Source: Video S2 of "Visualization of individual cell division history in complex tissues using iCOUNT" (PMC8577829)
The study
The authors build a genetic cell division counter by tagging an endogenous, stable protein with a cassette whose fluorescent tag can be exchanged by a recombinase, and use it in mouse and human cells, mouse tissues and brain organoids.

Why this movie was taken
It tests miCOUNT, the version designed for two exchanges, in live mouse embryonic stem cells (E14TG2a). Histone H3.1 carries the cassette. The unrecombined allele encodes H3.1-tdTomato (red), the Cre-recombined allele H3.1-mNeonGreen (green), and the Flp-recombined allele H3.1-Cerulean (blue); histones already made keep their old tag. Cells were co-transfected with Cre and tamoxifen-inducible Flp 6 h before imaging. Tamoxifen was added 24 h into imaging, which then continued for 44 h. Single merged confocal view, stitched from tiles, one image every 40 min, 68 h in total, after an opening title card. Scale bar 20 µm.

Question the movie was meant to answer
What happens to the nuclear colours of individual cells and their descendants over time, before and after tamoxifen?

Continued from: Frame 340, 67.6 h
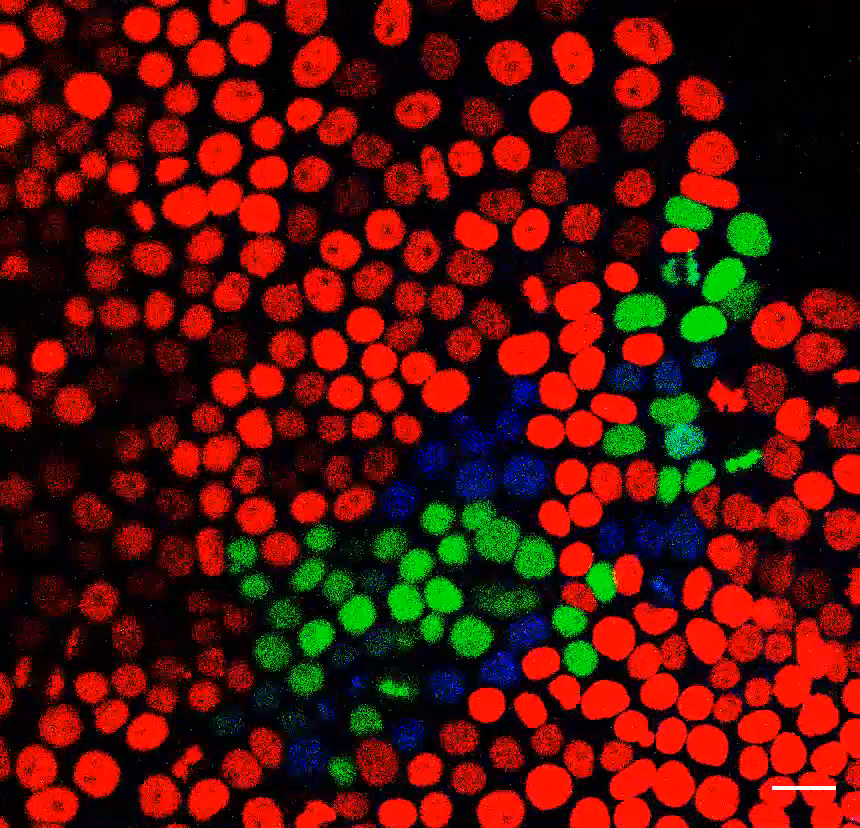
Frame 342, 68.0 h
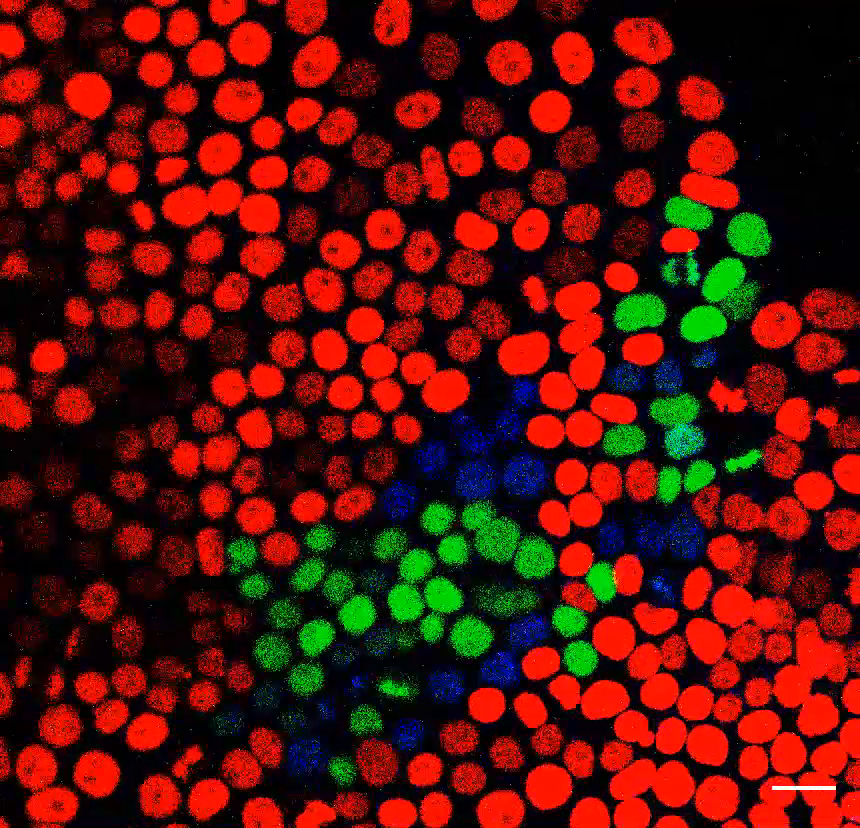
The stem cells show no further step here: every nucleus keeps its place, shape and label. Even the late-switching cell's two separating chromatin masses and the neighbouring mNeonGreen plate are unchanged. Anaphase normally passes within minutes, so this is almost certainly one time point held at the movie's end, not a mitotic arrest.

The final state still answers the question. Most cells never visibly switched and, after repeated divisions, hold only H3.1-tdTomato. The Cre-switched clone holds mainly mNeonGreen, with tdTomato below detection. Scattered members hold Cerulean, some with residual mNeonGreen, as expected if Flp acted in individual cells at different times. The separating cell carries both tags in both chromatin masses, capturing the principle: new synthesis sets the mixture and mitosis shares it out. Counting divisions would require measuring the old-to-new ratio in each cell, which colour alone cannot give.

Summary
Mouse ES cells make H3.1 mainly in S phase, so the allele sets the label of new chromatin while old histone is retained and shared between daughters. Early on, cells held only H3.1-tdTomato and divided without changing label. From about 20.5 h, descendants of two neighbouring founder cells, probably sisters, loaded mNeonGreen, most before dividing and the last group after. The resulting eight cells divided together at 36 to 37.7 h, and by 43.7 h tdTomato was below detection in them. Cerulean appeared in two of these cells at about 41 h, some 13 h after the probable tamoxifen pause, then in more from about 47.5 h, with staggered onset during interphase. Mitoses left daughters with matching mixtures, and interphase shifted the ratio further. Cerulean cells kept dividing, with cycles of about 9 to 13 h and one of about 18 h. By the end, scattered Cerulean cells lay among mNeonGreen relatives, surrounded by tdTomato-only cells. S-phase loading is inferred, since no replication marker was imaged. The labelled hours include a held title card: imaging starts at 9.0 h, and cycle lengths here count 40 min per new image.

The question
The movie clearly shows the sequence: tdTomato alone, then mNeonGreen replacing it in a few cells, then Cerulean replacing mNeonGreen in some of those after tamoxifen. The frame at 43.7 h shows mNeonGreen cells and the first dim Cerulean cells; 53.2 and 60.4 h show mixed intermediates and spreading Cerulean; 68.0 h shows all three populations, with unswitched cells still tdTomato-only despite repeated division. It only partly tests counting: the display is a single merged plane, bright tdTomato nuclei saturate, and crowding and defocus leave some lineages uncertain. In the clearest Cerulean cell, however, total mNeonGreen stayed roughly level through interphase and was recovered in its two daughters, as a division counter requires. Cerulean following tamoxifen fits induced Flp, but without an untreated control, leak cannot be excluded.

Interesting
1. Unrecombined nuclei differ greatly in tdTomato, and bright or dim mothers tend to leave similar daughters. This could reflect ploidy, allele copy number or stable expression differences. Moderately sure of the pattern, unsure of the cause, since focus contributes. Z-stacks with DNA content and allele copy measurements would test it.

2. Old label looks as if it vanishes, but most of it seems to be shared and spread. The first Cerulean pair showed little mNeonGreen per nucleus by 53.2 h, yet the two sisters' summed mNeonGreen matched their mother's for most of that interval. In the third cell's daughters the sum fell by roughly a quarter between 56.2 and 62.8 h without division; bleaching, focus or slow histone turnover could explain that. Moderately confident of the first point, less of the second. Whole-nucleus z-stacks, with and without an S-phase block, would separate these causes.

3. Some nuclei carried chromatin buds for hours, and one budded mNeonGreen cell loaded Cerulean and entered mitosis. ES cells may tolerate segregation errors. Fairly sure of the buds, unsure of origin. Faster three-dimensional imaging with centromere, nuclear envelope and DNA-damage markers would show how buds form and whether they replicate.

